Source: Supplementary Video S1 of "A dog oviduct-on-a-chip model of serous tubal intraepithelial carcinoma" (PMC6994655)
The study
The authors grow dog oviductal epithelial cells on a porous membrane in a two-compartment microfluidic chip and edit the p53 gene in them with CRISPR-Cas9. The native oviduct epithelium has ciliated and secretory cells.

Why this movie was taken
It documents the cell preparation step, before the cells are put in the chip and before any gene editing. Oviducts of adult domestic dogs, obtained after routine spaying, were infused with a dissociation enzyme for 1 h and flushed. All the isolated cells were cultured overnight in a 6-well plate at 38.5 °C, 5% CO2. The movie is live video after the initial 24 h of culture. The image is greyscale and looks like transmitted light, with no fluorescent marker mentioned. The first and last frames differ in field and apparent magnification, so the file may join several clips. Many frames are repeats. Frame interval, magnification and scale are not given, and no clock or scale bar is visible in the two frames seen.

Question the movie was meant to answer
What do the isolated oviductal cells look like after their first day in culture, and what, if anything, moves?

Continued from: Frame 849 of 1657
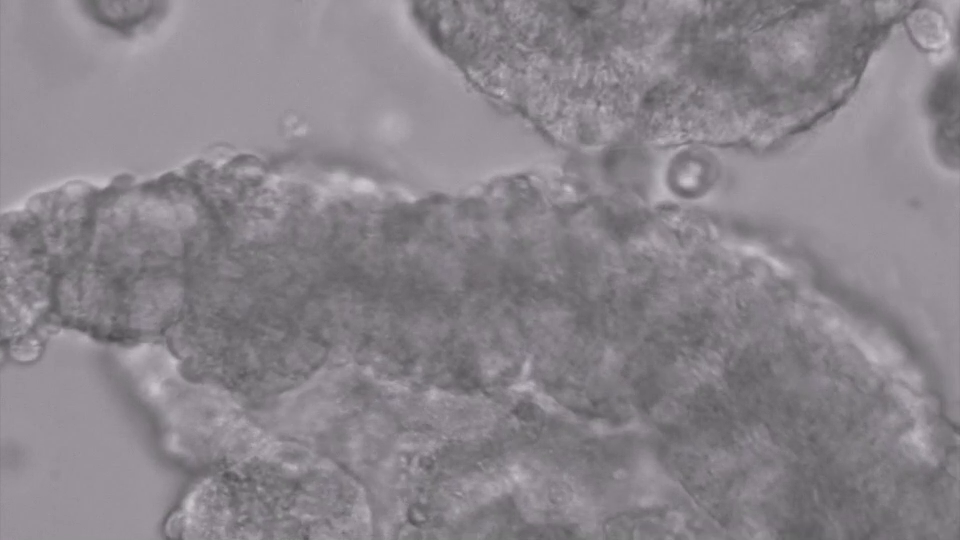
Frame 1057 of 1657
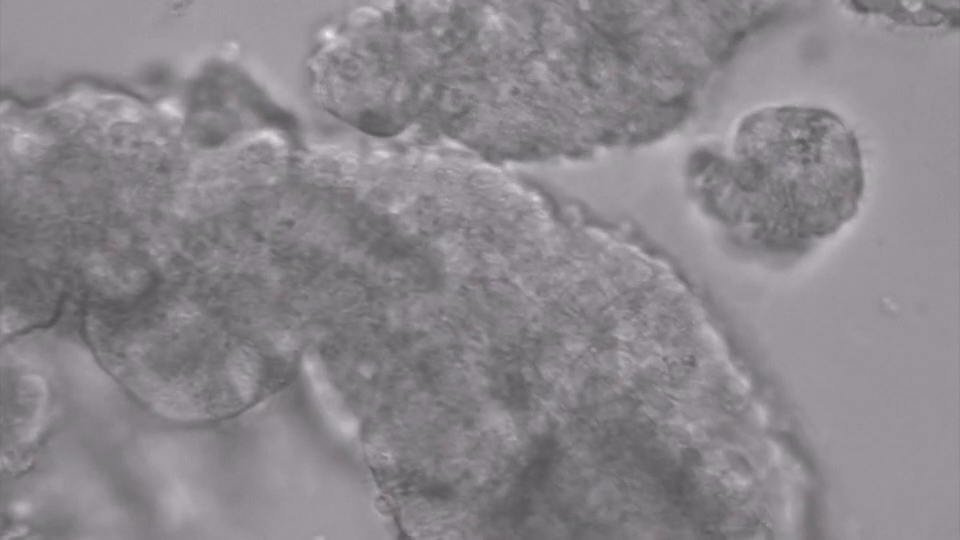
The tapering piece keeps turning counterclockwise, with its visible arm dropping roughly thirty degrees before the stage moves, so propulsion, probably ciliary, has not stalled. The turn is gradual, and the arm's thickness and central crease persist, which fits rigid rotation. The sideways jump and streaking that follow are stage movement, after which the fragment turns about ten degrees further.

The newly exposed underside shows smooth, thin-edged lobes meeting at deep clefts, while the outer flank remains a row of bulging cells. Two such different faces fit a folded, polarised sheet, but which is apical and which basal is not established here.

The rounded piece closes back on the flank until they touch or overlap, reversing the gap I described, and its newly shown end carries bulging cells, so its smooth border is only partial. The refractile cell first travels with that piece, opposite to the flank, then is lost near the flank. A small dark clump instead rides along with the flank, probably stuck to it. A separate hook-shaped ball comes into view with its hook at, or almost at, the end of the rounded piece, and a clear gap shows between them later. Contact at first cannot be excluded, so its small change of orientation does not show that it turns unaided. Ciliary strokes are still unresolved.

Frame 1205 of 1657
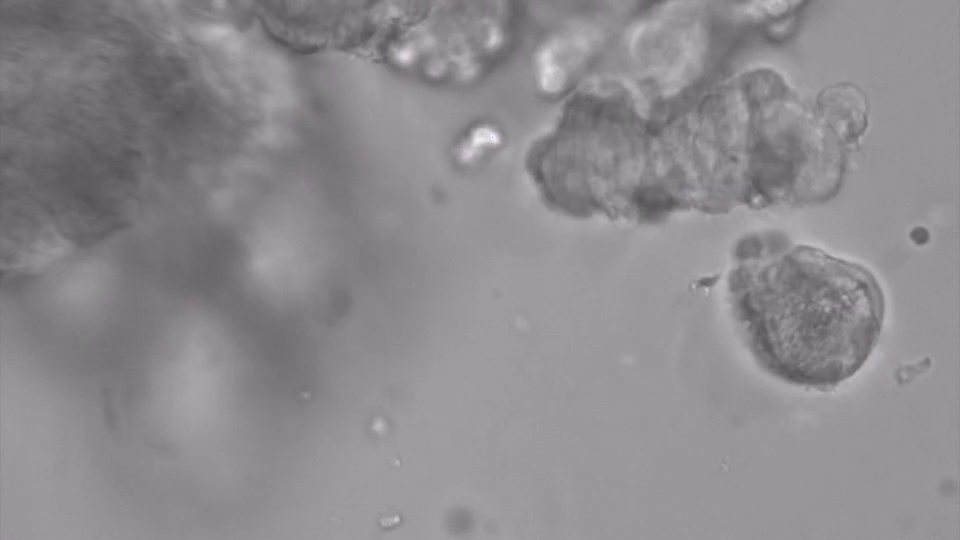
The smaller epithelial pieces keep moving independently of the large fragment, as bodies carrying their own active cilia or caught in local flow would. The hook-shaped ball first turns about thirty degrees counterclockwise, dipping its bud, then swings back clockwise well past its starting angle, carrying the bud over its upper side as the ball approaches, or overlaps, an elongated piece; the two then separate, so that encounter did not hold them together. The clockwise swing runs opposite to the large fragment, which turns roughly another twenty degrees counterclockwise.

The large fragment withdraws one way while the ball and the elongated piece move the other, and stage movement would shift them all alike, so its departure is not just stage movement. Its rounded end, with out-of-focus lobes beyond it, shows how thick the tissue is. Fine hair-like streaks on its surface could be cilia or tall cells; strokes remain unresolved.

The elongated piece turns to show cross-striations and deep creases, probably packed columnar cells in a folded sheet. A round cell stays on its end throughout, so adhesion persists even there. A bright, separate two-lobed body nearby may be dying cells.

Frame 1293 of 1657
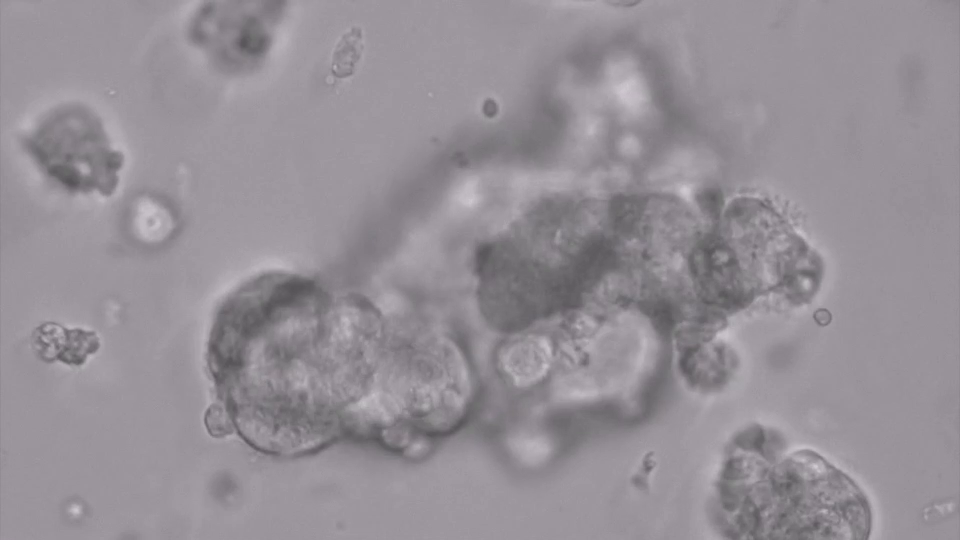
The small epithelial pieces appear to be stirring the medium around them, as working cilia would. A dark body drifts steadily toward the rounded end of the elongated piece, while out-of-focus bodies hold nearly still until the stage moves. The large fragment continues to leave view against these steadier bodies, so it is travelling through the medium.

The same rounded end now bears short, hair-like projections in a sharp view, with no streaking. This is the best candidate yet for surviving cilia, although individual strokes are still unresolved.

The elongated piece rolls, replacing its striated face with bulging cells and bringing attached clumps into view underneath. A two-lobed rounded piece turns counterclockwise, carrying a small cell that stays on its edge, so adhesion persists. Out-of-focus tissue lies between and behind these two pieces and may join them, or simply overlap. The bright two-lobed body drifts away and resolves into granular rounded parts, so its brightness was partly focus, and cell death remains only a guess.

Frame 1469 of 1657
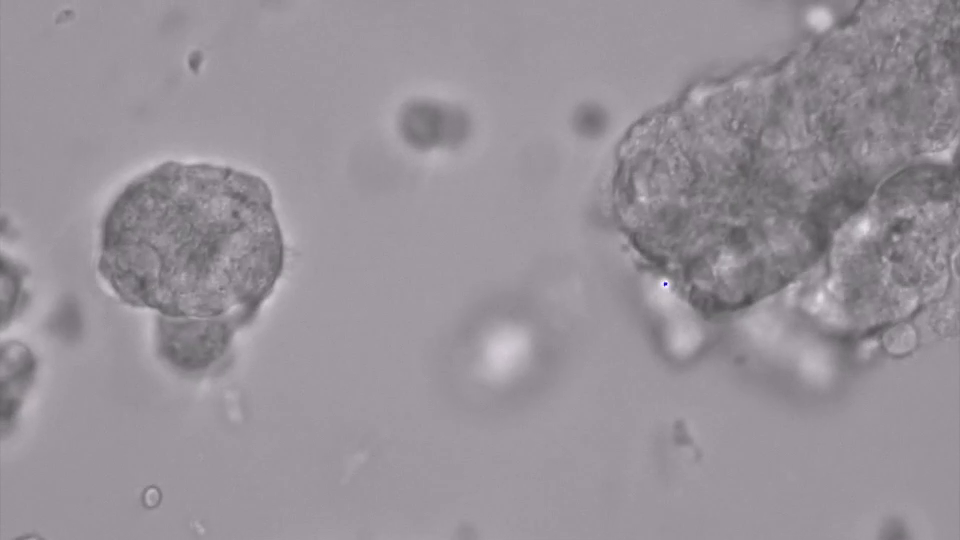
A ball of epithelial cells comes into view and turns clockwise as one body, as uneven ciliary cover on a small, low-drag cluster would make it do. A clear, thin-walled round body on its underside swings up one flank, while the granular bud cluster on the opposite side swings beneath. Together they turn roughly sixty degrees, fairly steadily. The buds travel with the ball, so they are attached. The clear one, perhaps a swollen cell or bleb, later disappears from view, and detachment cannot be told from being hidden behind the ball.

Over the same interval the elongated piece hardly moves, so a uniform current or stage movement cannot explain the turn. Its hair-like fringe stays at the same border while the fine pattern within it keeps changing, more than twice as strongly from view to view as the tissue behind it, which has similar contrast. Rapid movement of this kind fits beating cilia better than fixed debris, although separate strokes cannot be followed.

The blurred tissue beside the elongated piece had first resolved into smooth, overlapping lobes, so the "two-lobed" piece probably belongs to a larger folded mass. A stage move then reveals a thick fragment with a mosaic of still-packed cells, and no cells are seen spreading.

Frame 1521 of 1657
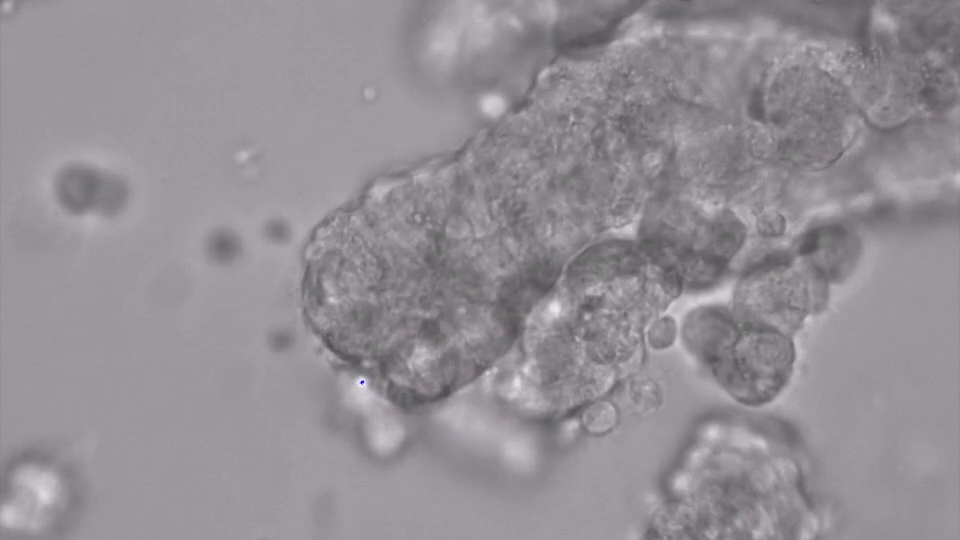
The cell ball keeps turning clockwise as one body, roughly another twenty degrees before the stage moves, so whatever drives it is still working. Its bud swings from beneath the ball toward one flank without parting from it, so adhesion holds at that narrow neck too. The ball's centre barely moves, which fits torque from its own cilia.

The medium between ball and fragment is also in motion. The bright, out-of-focus body, a small dark body just off the fragment's rounded end and a speck below it all drift steadily past that end, while a blurred dark pair stays put. Such local flow is probably stirred by ciliated surfaces and could help turn the ball. The fragment itself shifts only slightly, and cilia strokes remain unresolved.

The stage move shows the fragment extending into overlapping, smooth-edged lobes with deep clefts, probably folded epithelium. Rounded clusters and single cells lie along its inner side, some perhaps loosening, but no shedding is seen.

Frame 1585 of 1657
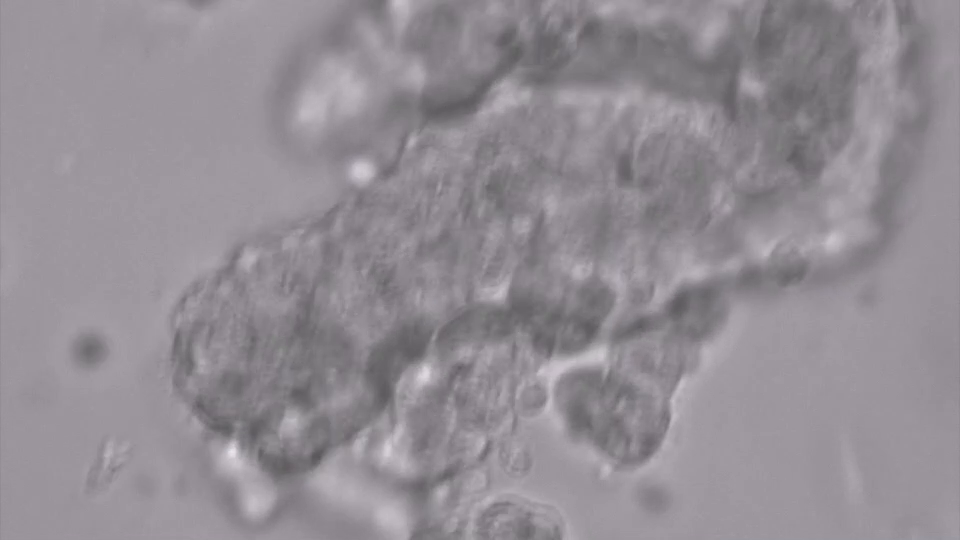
The large fragment stays almost still while fluid streams past its rounded end, so the tissue can move medium instead of itself, much as fixed ciliated cells do in the oviduct. Before the stage moves, two small bodies sweep past that end at different rates and draw close together, while a nearby dark body drifts only slightly and the blurred pair farther out holds its place. Such a local, graded flow is probably driven by cilia on the fragment, although no strokes are resolved.

The cell ball followed earlier is now out of the field, and a different, larger rounded piece moves beside the fragment's inner side. It first dips away from the fragment, then draws a little closer while drifting toward the rounded end. Its visible face changes from out-of-focus lobes to bulging cells and then to long striations, so it rolls out of plane as well as travelling. Its own cilia, flow stirred by the fragment, or both could drive this.

The rounded cells along the inner side keep their places despite this stirring, so they are still held. The final streaking is stage movement; the newly exposed far end curves round continuously, supporting a folded sheet.

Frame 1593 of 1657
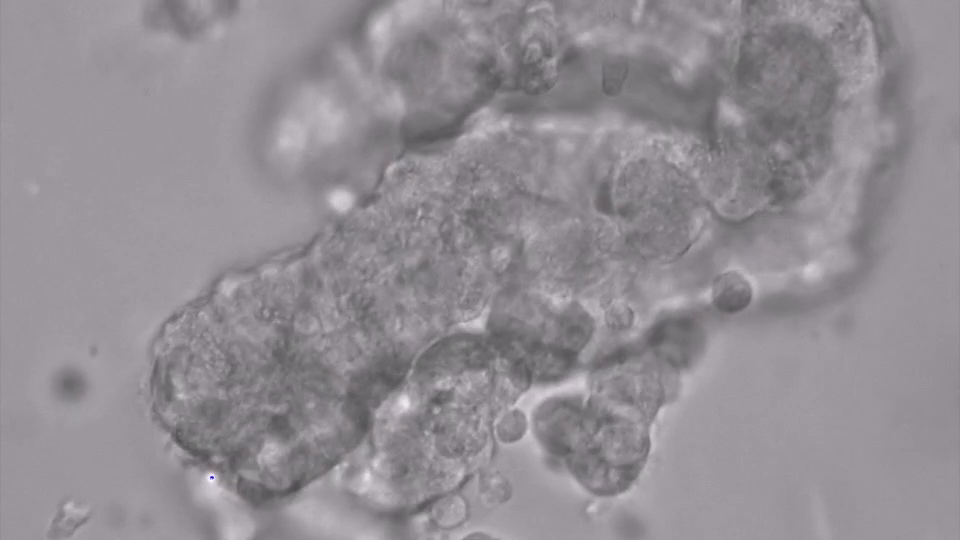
The large fragment holds its shape while loose bodies slip past it, so the medium around it still seems to be in motion. Most of the displacement is stage movement, but a round cell on the smooth outer limb slides along that border by most of its own diameter, toward the lobed inner side. It is therefore loose there, probably carried or rolled by cilia-driven flow. A ragged particle off the rounded end also drifts away, while the nearby dark body barely shifts relative to the tissue.

The rounded cells beneath the fragment keep their places, so they are still held or trapped. The larger rolling piece leaves view with the stage movement, so its rolling can no longer be judged.

As the blur clears, the fragment's surface resolves into a fine mosaic of packed cells over rounded folds. Its streaks had changed direction during the movement, so some striations I attributed to tall cells or cilia in earlier notes may have been blur. No strokes are resolved.

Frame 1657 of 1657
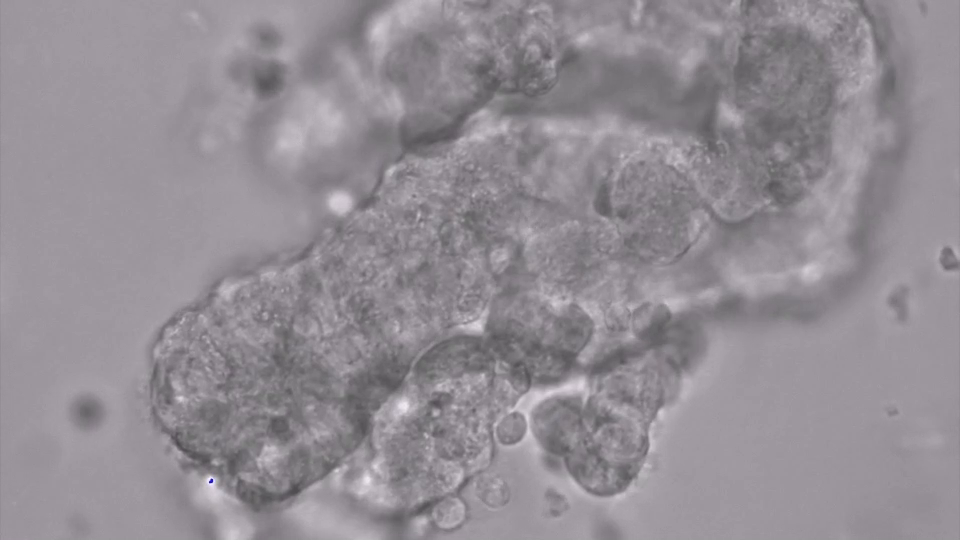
The fragment now acts as a stationary epithelium that moves the medium around it. With the stage at rest, its outline, surface mosaic and deep folds stay put while loose bodies travel along it in different directions. The round cell on the outer limb slides about two of its diameters along the border, quickly at first and then more slowly, into the crevice beside the lobed inner side. Clumps in the open medium beyond the outer limb drift toward the tissue, and a small clump below rises slightly toward the inner side. An out-of-focus dark pair approaches the opposite flank, while a ragged particle leaves past the rounded end.

Neither stage drift nor one uniform current explains these paths; flow from surviving cilia probably does, though no strokes were ever resolved. An oval body between the folds also shifts before being lost from view, so fluid may move there too.

The rounded cells beneath the fragment remain held. After a day, isolation has left cohesive, probably ciliated fragments, with no spreading seen.

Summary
The oviduct lining works as a cohesive sheet: junctions hold its cells together, and beating cilia push fluid across the luminal face. Enzyme treatment freed this sheet mostly as folded, multicellular fragments (frame 1). Once loose, ciliary force can turn a fragment; when a fragment is held or heavy, the same force moves the medium instead. In cultured human nasal epithelium, ciliary beating is known to spin detached spheroids in this way (PMC5364668).

The movie fits both outcomes. Small clusters tumbled and larger pieces turned as rigid bodies (frames 33–365). The large mass, almost still at first, turned about 135 degrees counterclockwise between frames 49 and 361, with a cell ball turning in step near its pivot. Fragments then met, and a crescent-shaped piece tipped opposite to its neighbour, probably pushed (frames 465–557). After a cut to higher magnification (frame 561), a tapering fragment, probably the same mass, kept turning counterclockwise (to about frame 1141). Later, a separate cell ball turned clockwise (to about frame 1504), while loose bodies streamed past a nearly still fragment (frames 1521–1657). No fragment was seen to break up or spread. The frame interval is unknown, so speeds cannot be given. Ciliary driving is inferred.

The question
The movie answers the question partly. It clearly shows what the isolates look like: mainly thick, folded fragments and rounded clusters of packed cells, with some single round cells and debris, and no visible spreading (frames 1, 561, 1657). It also clearly shows that whole fragments rotate, at different rates and sometimes in opposite senses, and that loose bodies travel along them (frames 257–365, 557, 1469–1657). It does not show directly what drives this. Fine projections are visible in sharp views on a small cluster (before frame 257), on the cell ball beside the large mass (frames 465, 557) and on an elongated piece (frame 1293). The pattern within the last fringe keeps changing while the piece is still (up to frame 1444), which fits beating. No separate stroke can be followed, and flow stirred by neighbours could contribute: several separate pieces turned the same way at similar rates between frames 49 and 257. Viability, cell-type proportions, secretory cells and any stroma inside the pieces cannot be judged without markers.

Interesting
1. Fragments may keep their apical, ciliated face outward, as the fringes and the sustained turning suggest. In other species, oviduct explants form motile, everted vesicles with active cilia on the outside (PMC5489612). This would make rotation a simple readout of surviving ciliary function. Confidence is moderate. High-speed imaging, staining for acetylated tubulin and ZO-1, and reversible dynein inhibition would test it.

2. Ciliary cover may be uneven. Some pieces spin while others nearby barely move, and bodies pass one fragment along different paths (frames 1469–1657). This could reflect patches of ciliated and secretory cells, but size, drag and tethering could explain it too; confidence is low to moderate. Bead tracking around fragments, followed by staining the same pieces for FOXJ1 and PAX8, would separate these.

3. Rounded cells stay on fragment edges through collisions and stirring (frames 561–849, 1585–1657). They could be healthy cells with retained junctions, blebs, or dying cells being extruded; confidence in retention is good, in their identity low. Live/dead dye, annexin V and E-cadherin staining, then following which cells attach and spread, would show which ones could seed the chip.

